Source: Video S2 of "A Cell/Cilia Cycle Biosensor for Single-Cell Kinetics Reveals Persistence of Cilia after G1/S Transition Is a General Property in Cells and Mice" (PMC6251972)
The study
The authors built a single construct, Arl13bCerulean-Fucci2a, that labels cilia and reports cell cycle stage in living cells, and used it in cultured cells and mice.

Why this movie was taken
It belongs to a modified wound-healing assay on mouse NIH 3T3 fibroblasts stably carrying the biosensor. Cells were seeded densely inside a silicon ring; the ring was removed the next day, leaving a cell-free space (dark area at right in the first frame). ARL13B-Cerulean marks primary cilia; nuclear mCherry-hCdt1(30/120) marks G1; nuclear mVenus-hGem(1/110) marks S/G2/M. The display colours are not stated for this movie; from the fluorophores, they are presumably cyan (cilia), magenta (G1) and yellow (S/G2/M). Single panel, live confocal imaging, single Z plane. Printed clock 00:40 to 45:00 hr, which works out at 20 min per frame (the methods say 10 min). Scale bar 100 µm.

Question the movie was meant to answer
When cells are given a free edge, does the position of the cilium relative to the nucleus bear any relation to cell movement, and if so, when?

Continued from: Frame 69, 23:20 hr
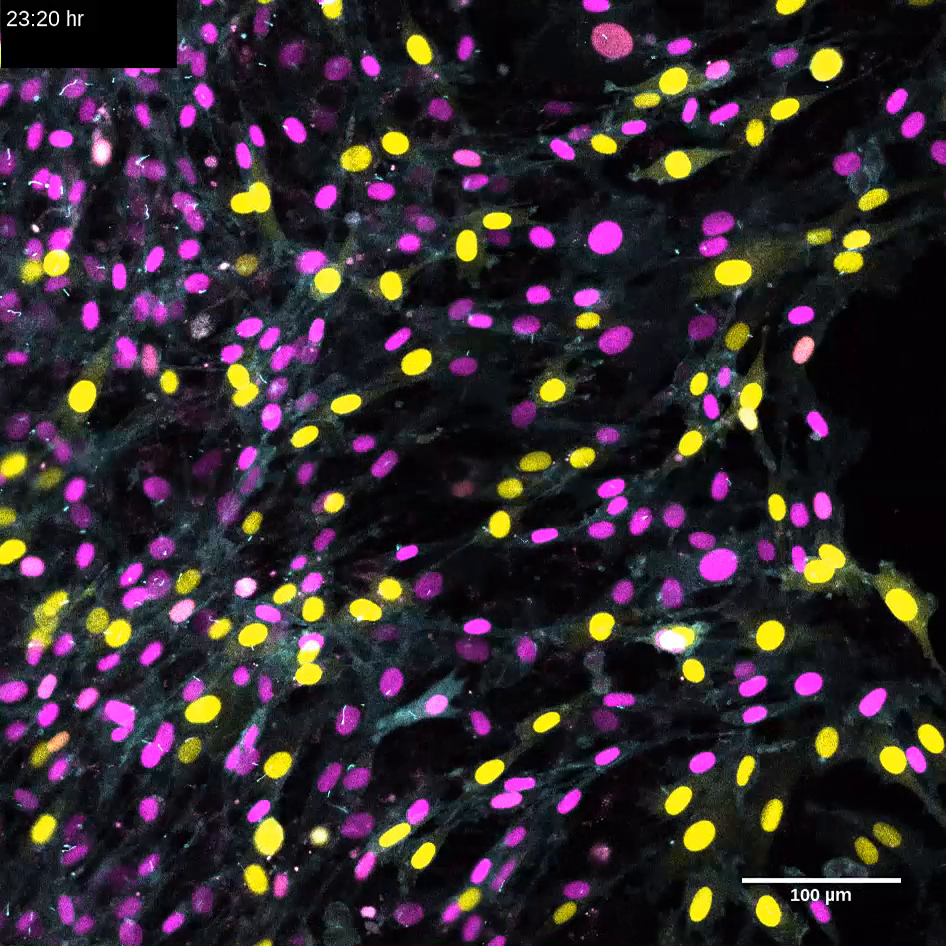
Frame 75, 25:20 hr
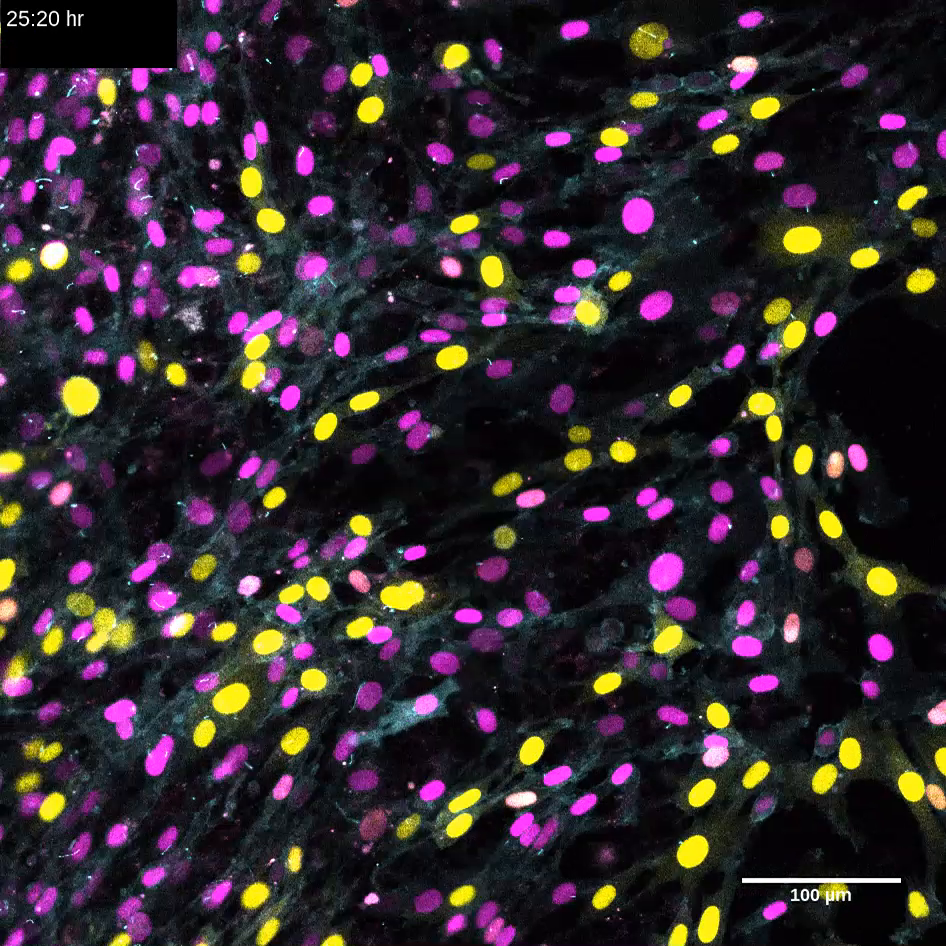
Fibroblasts at the concave border trade places and enter S phase together. One dual-labelled nucleus becomes hGem-only while sliding about 70 µm along the edge toward the lobe; a neighbour gaining hGem passes it the other way by about 25 µm, and a third gains hGem while also moving along the edge. Cycle entry therefore imposes no shared direction. The lobe's outer hGem leader leaves the field, and a follower moves about 40 µm outward in its place, so leadership is again handed on.

The large upper nucleus completes its switch from hCdt1 to hGem by about 25:00. An ARL13B rod travels with it through the whole change, from mostly hCdt1 through dual label to hGem alone, so the cilium very likely outlasts S-phase entry in this cell, although one plane cannot fully exclude a neighbour's rod. The former G2-exit cell stays single and hCdt1-positive.

Mitoses cluster in the upper group: at least three hGem cells are replaced by faint, Cerulean-outlined pairs between 23:40 and 24:40. ARL13B rods elsewhere show no common orientation.

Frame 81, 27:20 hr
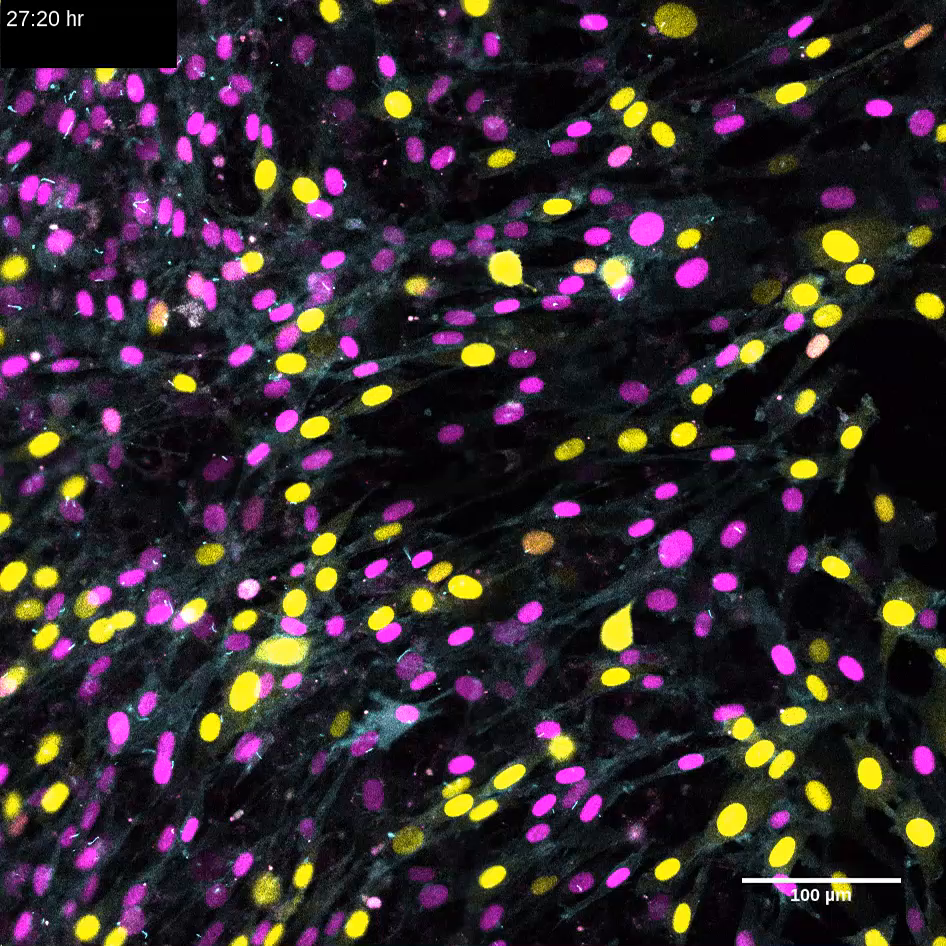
S-phase entry is again frequent along the concave border and lobe, but no more so than between about 21:00 and 23:00, so it reads as asynchronous cycling and not as one synchronised wave. At least four dual-labelled nuclei become hGem-only by 26:00-26:40 while still travelling, one about 55 µm along the lobe. The outermost hCdt1 nucleus gains hGem and loses most hCdt1 by 27:20 as it moves about 35 µm. S-phase entry again sets no shared direction.

Mitosis continues at the edge as well as within the sheet. Two border hGem cells are round at 26:40; one has lost its signal by 27:00 and the other by 27:20, both probably dividing, though their daughters are not clear. In the lobe, one cell rounds at 27:00; another fills with hGem by 27:20 but keeps a tapered process, so it has not fully rounded.

The former G2-exit cell remains single and hCdt1-positive. ARL13B rods still lie beside hCdt1 nuclei without a clear common orientation, and one stays over the large upper nucleus that is now hGem-only.

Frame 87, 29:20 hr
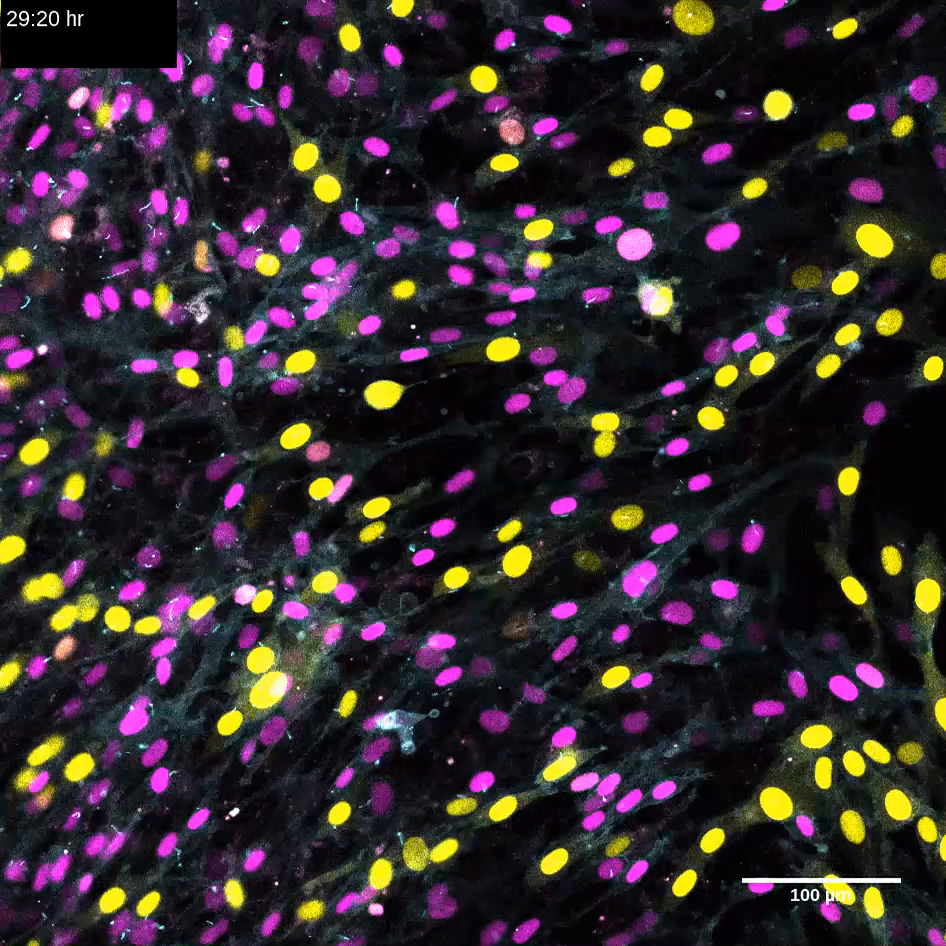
Mitosis continues across the front and shows its fast and slow steps. The tapered hGem-filled lobe cell does round, by 27:40, and by 28:00 is two Cerulean-outlined daughters without hGem; they respread with ruffled edges within 20-40 min. A neighbour nearer the edge and an upper-group cell divide on a similar schedule. The lobe cell that rounded at 27:00 instead holds hGem past 28:20 and fades slowly, so its outcome is uncertain.

Dual-labelled nuclei keep switching to hGem-only, one by about 28:20 while travelling about 55 µm outward over the interval. A very large hCdt1 nucleus in the upper group also gains hGem by 29:00-29:20, probably starting S phase. The former G2-exit cell remains single and hCdt1-positive, drifting about 30 µm back toward the sheet.

Behind the lobe, a Cerulean-bright cell retracts its processes after about 28:20 and collapses into a blebbed remnant, probably dying. An ARL13B rod still lies over the large upper nucleus more than four hours after it became hGem-only, so a cilium can probably last well into S/G2. Other rods show no clear common orientation.

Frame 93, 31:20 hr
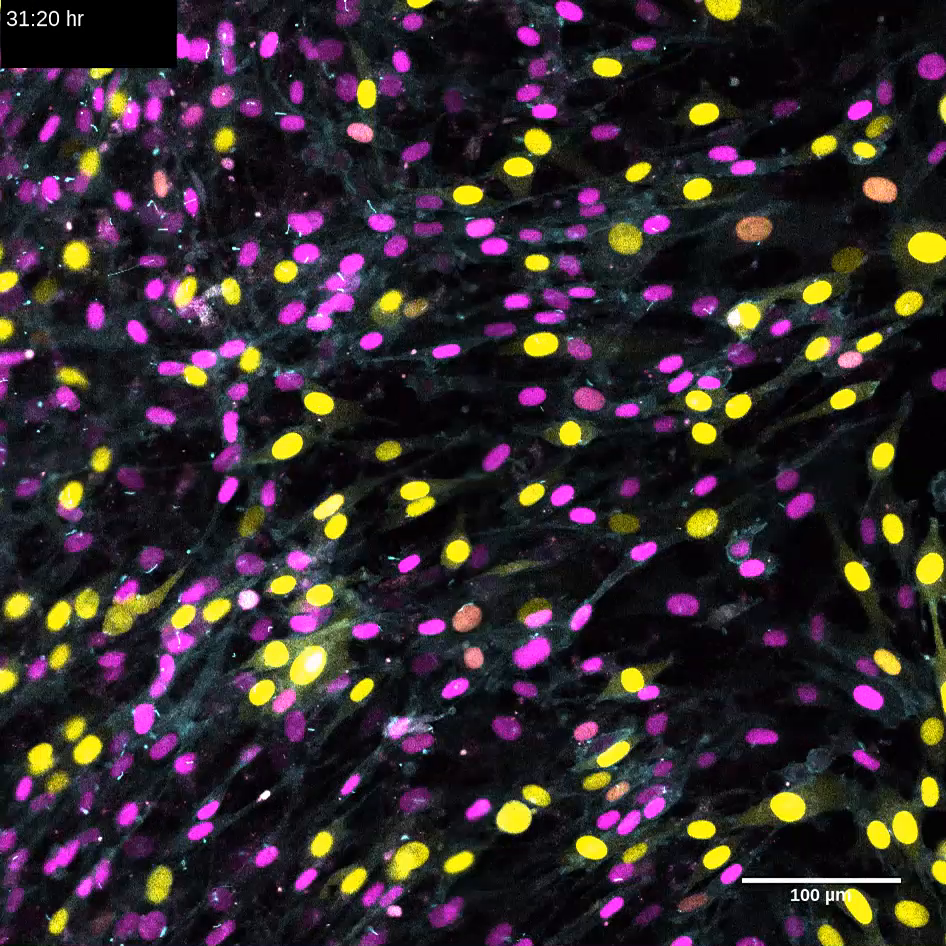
The fibroblasts keep entering and leaving the cycle along the front, and migration continues alongside. In the upper group, the very large nucleus that was gaining hGem loses nearly all hCdt1 by about 31:00, completing its switch. Two neighbours outward of it are dual-labelled by 31:20, so S-phase entry is staggered, not synchronised. Another nucleus at the concave border gains hGem while apparently travelling about 120 µm outward, roughly 60 µm/h, one of the fastest movers so far.

At least four hGem cells divide. A round one in the upper group becomes two Cerulean-outlined daughters by 29:40, and a lobe cell rounds at 29:40 and is a pair by 30:00. Another lobe cell fills with hGem while still elongated, then loses it by 30:20, so mitotic entry can precede full rounding.

The former G2-exit cell, still single and hCdt1-positive, moves about 80 µm back toward the sheet, so outward movement is not obligatory. ARL13B rods persist beside hCdt1 nuclei without a clear common orientation.

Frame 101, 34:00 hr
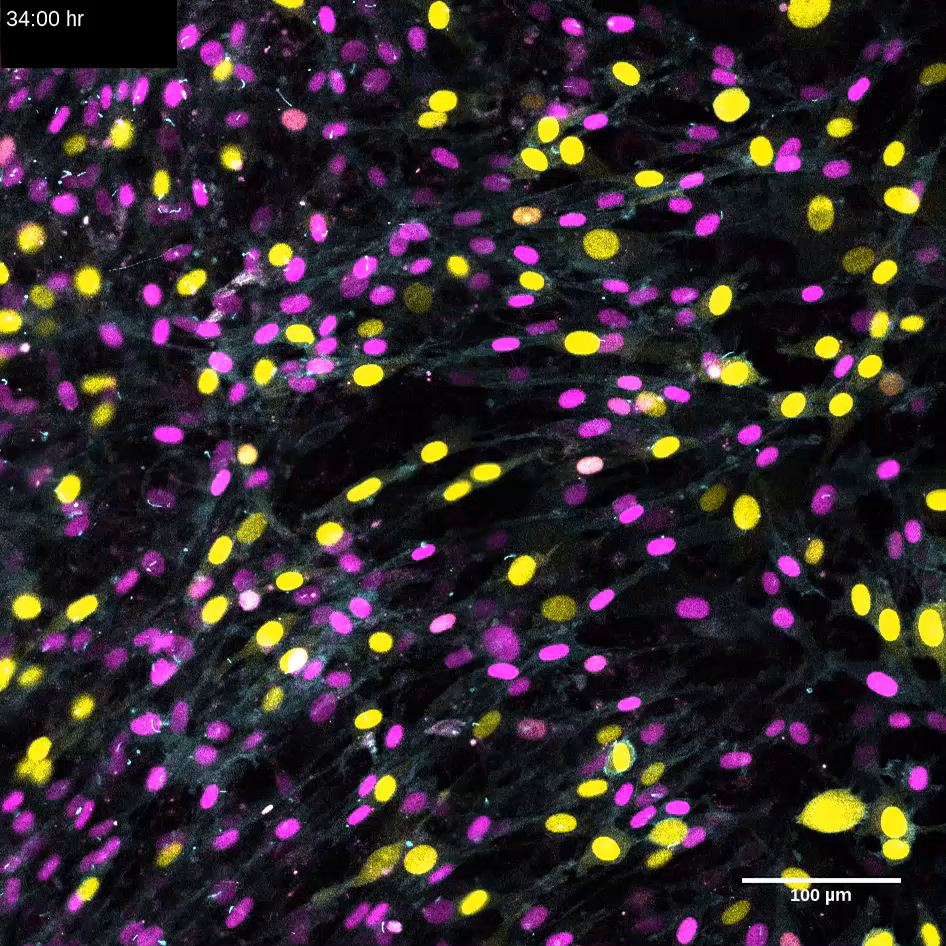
Large, presumably long-growing fibroblasts now reach mitosis, while neighbours only enter S phase, so the population remains unsynchronised. In the upper group, a cell with a very large hGem nucleus fills with reporter by 31:40, as expected once its nuclear envelope opens; by 32:20 a cluster of round, Cerulean-outlined cells stands there without hGem. It probably divided, but one plane cannot settle whether into two or more. At the lobe's outer edge, another big cell is filled and tapered at 32:20, rounds by 32:40 and has lost the reporter by 33:00, no slower than smaller cells. A third, at the lower border, fills only at 34:00. Ordinary-sized hGem cells also round and give way to faint outlined cells within 20-40 min.

The two dual-labelled upper nuclei finish their switch to hGem by 32:20, and a hCdt1 neighbour farther back gains hGem from about 32:20 while moving about 40 µm outward.

A gap widens behind the moving streams, so cells redistribute rather than close ranks. ARL13B rods still show no clear common orientation.

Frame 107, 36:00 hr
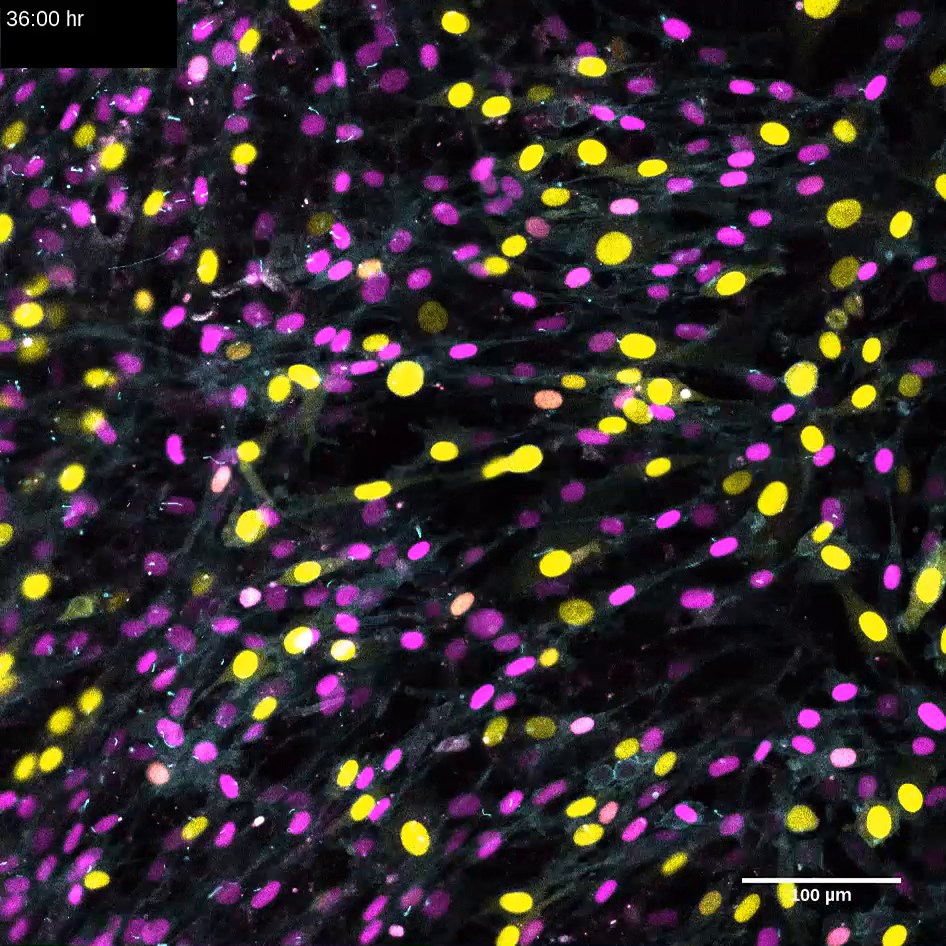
Mitosis strikes the big fibroblasts at the lower border and lobe in quick succession. The lower-border cell that had filled with hGem by 34:00 rounds at 34:20 and is replaced by Cerulean-outlined daughters without hGem by 34:40, so large size need not slow division. Two lobe cells follow, losing hGem by 35:00. In the upper group, a cell round at 35:40 is a pair of small, faint hGem rings at 36:00, probably daughters caught as APC/C finishes destroying the reporter; two other large hGem cells have just rounded.

S-phase entry continues in the streams: one dual-labelled nucleus becomes hGem-only by about 35:20 while moving roughly 40 µm outward, and two neighbours gain hGem in turn.

A long ARL13B rod that first overlies an hGem cell then travels with an hCdt1 nucleus, so ownership is safer to judge over time. Another rod stays over a barely moving hCdt1 nucleus. No common orientation emerges.

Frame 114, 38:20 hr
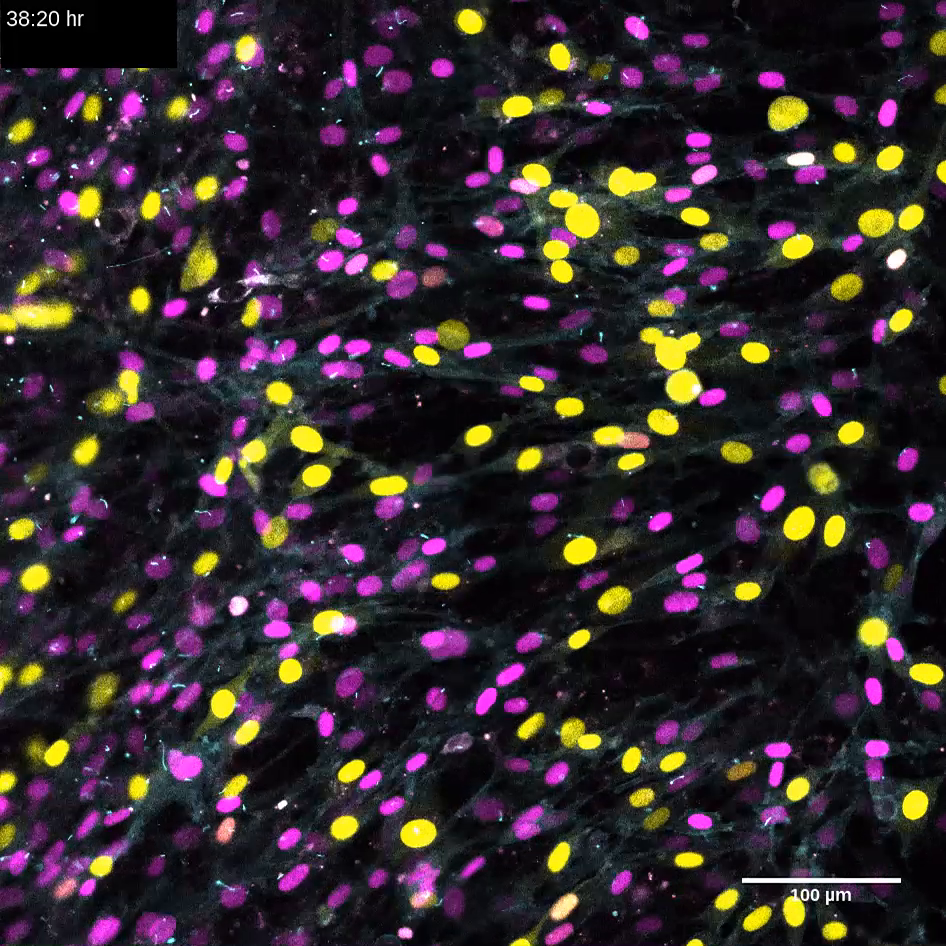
The fibroblasts show that starting S phase does not set a direction: two dual-labelled nuclei in the upper streams both lose hCdt1 and become hGem-only, by about 37:40 and 38:00, yet one moves about 45 µm outward and the other about 70 µm back toward the sheet. A third makes the switch at the lower border while drifting about 35 µm back. With the original edge now dispersed, local gaps and contacts probably steer cells more than one outward cue.

Mitosis continues. The rounded cell in the upper streams loses hGem by 36:40. A filled cell farther out rounds by 36:40 and is replaced by Cerulean-outlined cells by 37:20. Another fills at 38:00 and is already fading at 38:20, while an upper-stream cell that rounded by 38:00 still holds hGem. By contrast, one very large hGem nucleus stays intact, so size alone does not trigger division.

ARL13B rods still lie beside hCdt1 nuclei, without a clear common orientation.

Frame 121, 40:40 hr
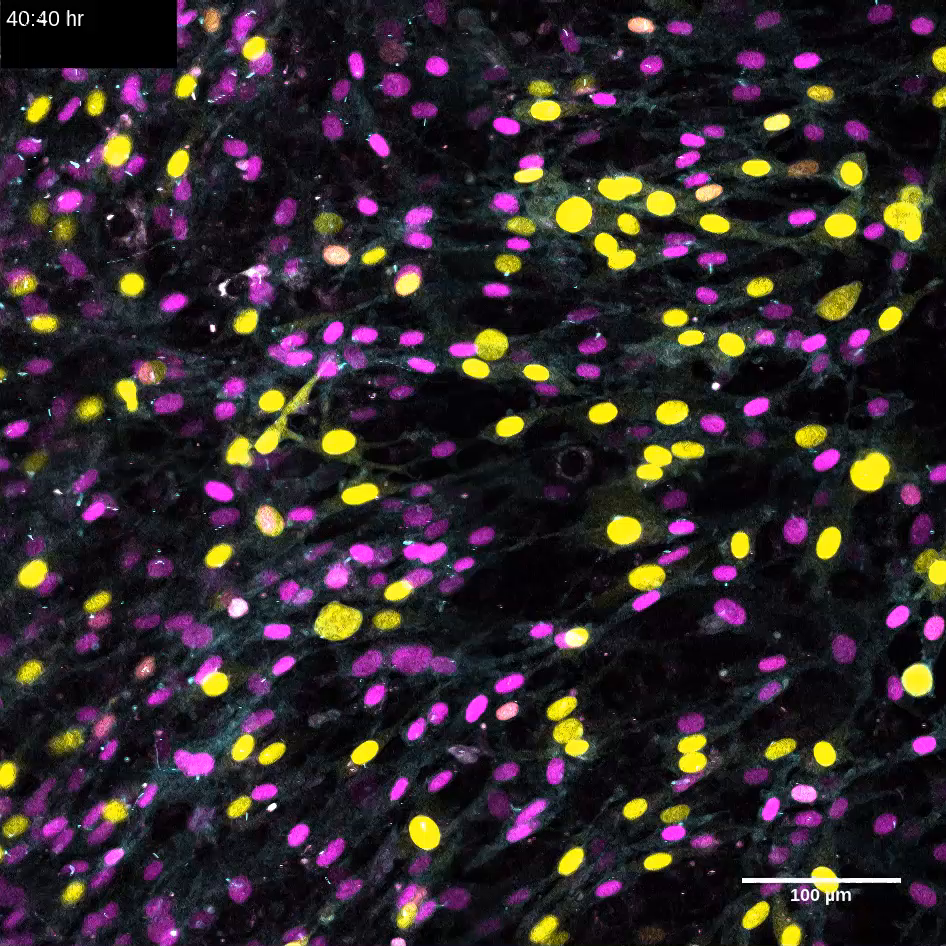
Mitosis again reaches several fibroblasts in the upper streams. The cell that was round at 38:20 loses hGem by 39:00, and the one already fading loses it by 38:40; Cerulean-outlined cells remain at both sites. A third rounds at 40:00 and by 20 min later is a pair of faint hGem rings, probably daughters. Another still has a distinct nucleus at 40:00, is filled and tapered at 40:20, and has lost that signal by 40:40, so envelope breakdown to hGem destruction can take under 40 min. Two more large cells are filling at 40:40.

Cytoplasmic hGem alone does not prove mitosis, however: one cell near the lobe keeps weak signal in a long process around brighter nuclear signal for over half an hour, probably from high expression or leakage.

S-phase entry continues too. One dual-labelled nucleus becomes hGem-only by 40:00 while drifting about 35 µm outward. ARL13B rods still show no clear common orientation.

